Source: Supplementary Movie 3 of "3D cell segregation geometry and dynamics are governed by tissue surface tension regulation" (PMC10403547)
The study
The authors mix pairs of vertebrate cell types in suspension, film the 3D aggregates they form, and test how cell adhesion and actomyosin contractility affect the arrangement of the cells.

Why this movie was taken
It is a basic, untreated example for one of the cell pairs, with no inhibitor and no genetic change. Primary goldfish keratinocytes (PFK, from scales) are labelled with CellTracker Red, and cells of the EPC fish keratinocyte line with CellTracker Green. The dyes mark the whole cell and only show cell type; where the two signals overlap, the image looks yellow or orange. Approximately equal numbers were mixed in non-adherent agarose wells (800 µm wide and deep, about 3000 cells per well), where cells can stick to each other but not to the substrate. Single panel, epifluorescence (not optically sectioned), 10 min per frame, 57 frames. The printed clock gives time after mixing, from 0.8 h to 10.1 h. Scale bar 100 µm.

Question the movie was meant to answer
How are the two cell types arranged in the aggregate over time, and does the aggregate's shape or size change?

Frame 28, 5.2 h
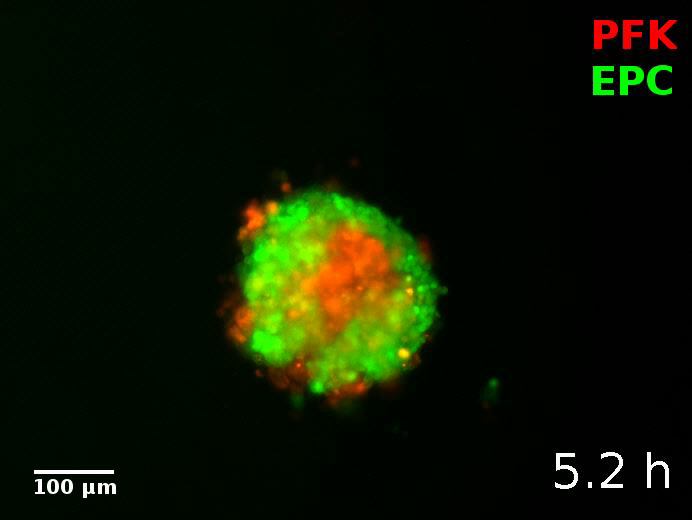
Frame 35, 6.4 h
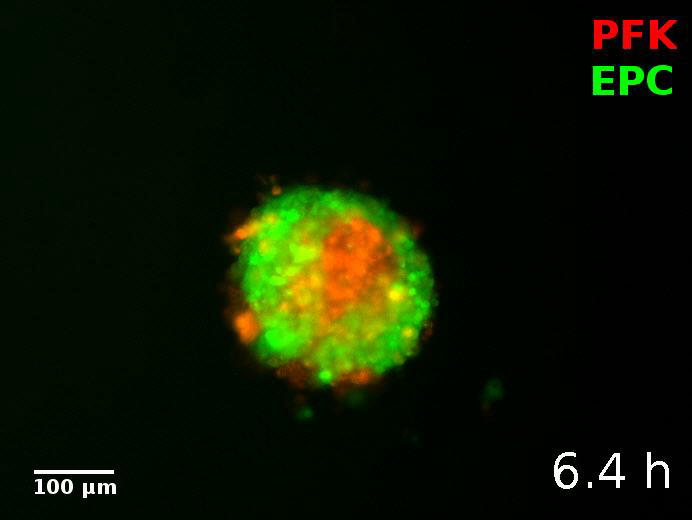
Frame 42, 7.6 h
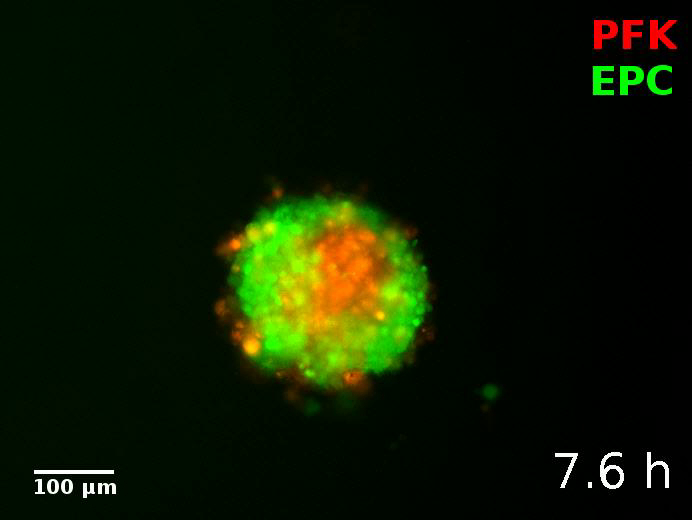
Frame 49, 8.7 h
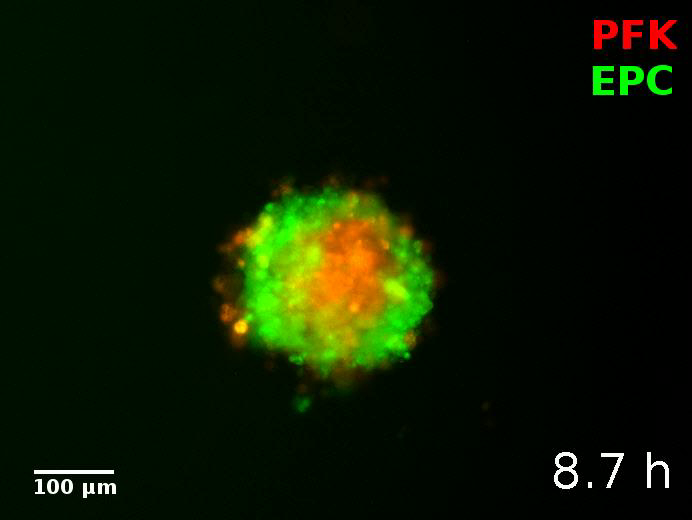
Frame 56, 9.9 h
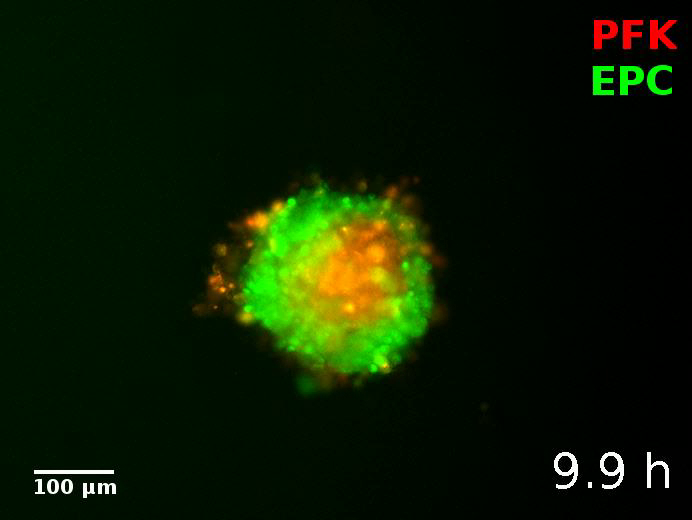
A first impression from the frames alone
One compact mixed-signal cell seems to travel inward through the tissue and stop at the PFK core. Seen: a small bright mixed-signal body at first overlaps a larger, more diffuse mixed-signal patch right of the core. It separates from that patch at about 6.6-6.7 h, moves left and inward over roughly 2-3 h, and then stays at the lower edge of the core to the end. I estimate a total path of about 50-60 µm by eye. The neighbouring patch stays on the right and the core does not make the same move, so a rigid in-plane turn does not explain it. Inference: this may be a single-cell sorting event, which would qualify the summary's view that the core forms mainly by patch fusion. Its stop at the core edge could reflect capture by like cells. Alternatives are a cell crawling over the surface, parallax from out-of-plane rolling, or swapped identity between frames.

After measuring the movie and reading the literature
One small bright body slides toward the core
In one ball of two mixed fish skin cell types, a single small double-coloured body about 10 µm wide moved roughly 50 µm out of step with its neighbours in a little over two hours and stopped at the edge of the red core, but the unsectioned image cannot show whether it went through the ball, over its surface, or is a living cell.

When PFK and EPC cells are mixed, the red PFK gather inside and the green EPC outside. The paper says domains form and grow by fusion and measures mean domain size. The first reader noticed one small red-and-green body that seemed to leave the right flank and stop at the lower edge of the core.

The tests that would make this a sorting event cannot be run here: there is no depth, no nuclear label, no sign of whether the body is alive, and it is 1 object in 1 movie, with no like event in the 3 others opened, most of which could hardly test it. What follows is about movement in the image plane.

That movement is there. The body is about 10 µm across and travels 55 µm between frames 36 and 50, then nearly stops. It separates from a paler patch at 6.6-6.7 h. Its green signal links from frame to frame at 0.94-0.97 through the fastest leg, and at 0.95 across two dim frames, so a swap is unlikely, although some longer red links prefer other spots.

The aggregate is not still. It turns by about 8 degrees, and lower-right tissue slides left by 15-30 µm, so part of the journey is shared. After removing turn, shift and shrinkage, 53 µm remains for frames 36-50, more than for any landmark in that fit.

Over most of the movie, though, large relative movement is not rare: 19 of 336 track-windows exceed 24 px, including a rim spot at 32.5 px. Only direction is unusual. Six track-windows go clearly inward, three of them this body, while 18 go outward. There is no general inward drift to support sorting by single cells.

What the body is remains open. It has green as well as red signal, red is saturated and the colours drift. In frames 48-49 it blurs while everything around it stays equally sharp, so it changed depth or was covered. It may be a cell on the face toward the lens, inside the tissue, or a dead cell carried along. Speed does not decide: the group's own 2D work gives PFK 105 to over 500 µm/h and EPC 20-35 µm/h, so a 60 µm/h burst is possible for PFK.

The paper does not report it. Its figure of this movie ends at 5.1 h, and its PFK size curve is nearly flat by then. Single-cell motion in these cells in 2D, and inward movement in spheroids, are known. This is a real, modest observation; capture by the core is untested, and one object cannot qualify the fusion account.

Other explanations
1) Crawling or flow over the near surface, so 'inward' is only projection. For: sharper than the blurred core beneath, shared leftward current. Not excluded. About 45%; overlaps with the best explanation.
2) Turn or roll of the whole ball. For: it turns by 7-9 degrees and lower-right tissue moves the same way. Against: both fits leave 32-45 px. Depth parallax is not excluded because all landmarks may lie at another depth. About 15% as main cause.
3) Swapped identity. Against: green links 0.94-0.97 and 0.95 across the dim frames. For: some red skip links prefer other spots. About 5%.
4) Dead cell, debris, or a cell that took up dye, carried by shear. For: small, round, very bright in both colours; similar spots at the rim, one of which also moves 32.5 px against the body. Against: it outruns the tissue next to it. About 35%; overlaps with 1.
5) Display: red saturates and the balance drifts, median green in bright-red pixels 60 to 142. It weakens colour as cell type but cannot make movement.

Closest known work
Nearest opened: PMC3280994 (opened). Same group, same PFK and EPC, mixed in 2D layers, with single-cell tracks, speeds and segregation by collective motion. Left as new: one such displacement in a 3D, rounded aggregate; cell type and mechanism not established.
PMC7788919 (opened): time-lapse of mixed mouse ES aggregates in which cells change position during sorting. Differs: cell type, and adhesive cells end outside.
PMC7455028 (opened): reviews and models inward movement of labelled cells and inert beads in tumour spheroids. Same: even passive bodies move in. Differs: proliferation-driven.
PMC8358442 (abstract only): ovarian spheroids allowing intercellular movement. PMC8389523 (abstract only): simulated sorting by domain coalescence.

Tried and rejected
Track before frame 33: spots cross. Whole-body drift: a few px. 2D turn + scale and 3D near-surface roll: leave 32-45 px. Neighbour swap: rejected by green links. My first 44-45 link in a check failed because its search window was too small; repeated with a wider window, it gave 0.94 red and 0.97 green. General inward bias: none. My earlier statement that this body had the largest residual of 150 tracks came from five windows, one chosen on the event; the wider survey shows other large movers and one track-window at 35.8 px, probably this body or a spot crossing it before frame 33, so I withdrew it as a claim of uniqueness. The unchecked linker (29 of 217 large shifts) was replaced by two-way checked tracks. Whole-image refocus as cause of the dim frames: rejected.

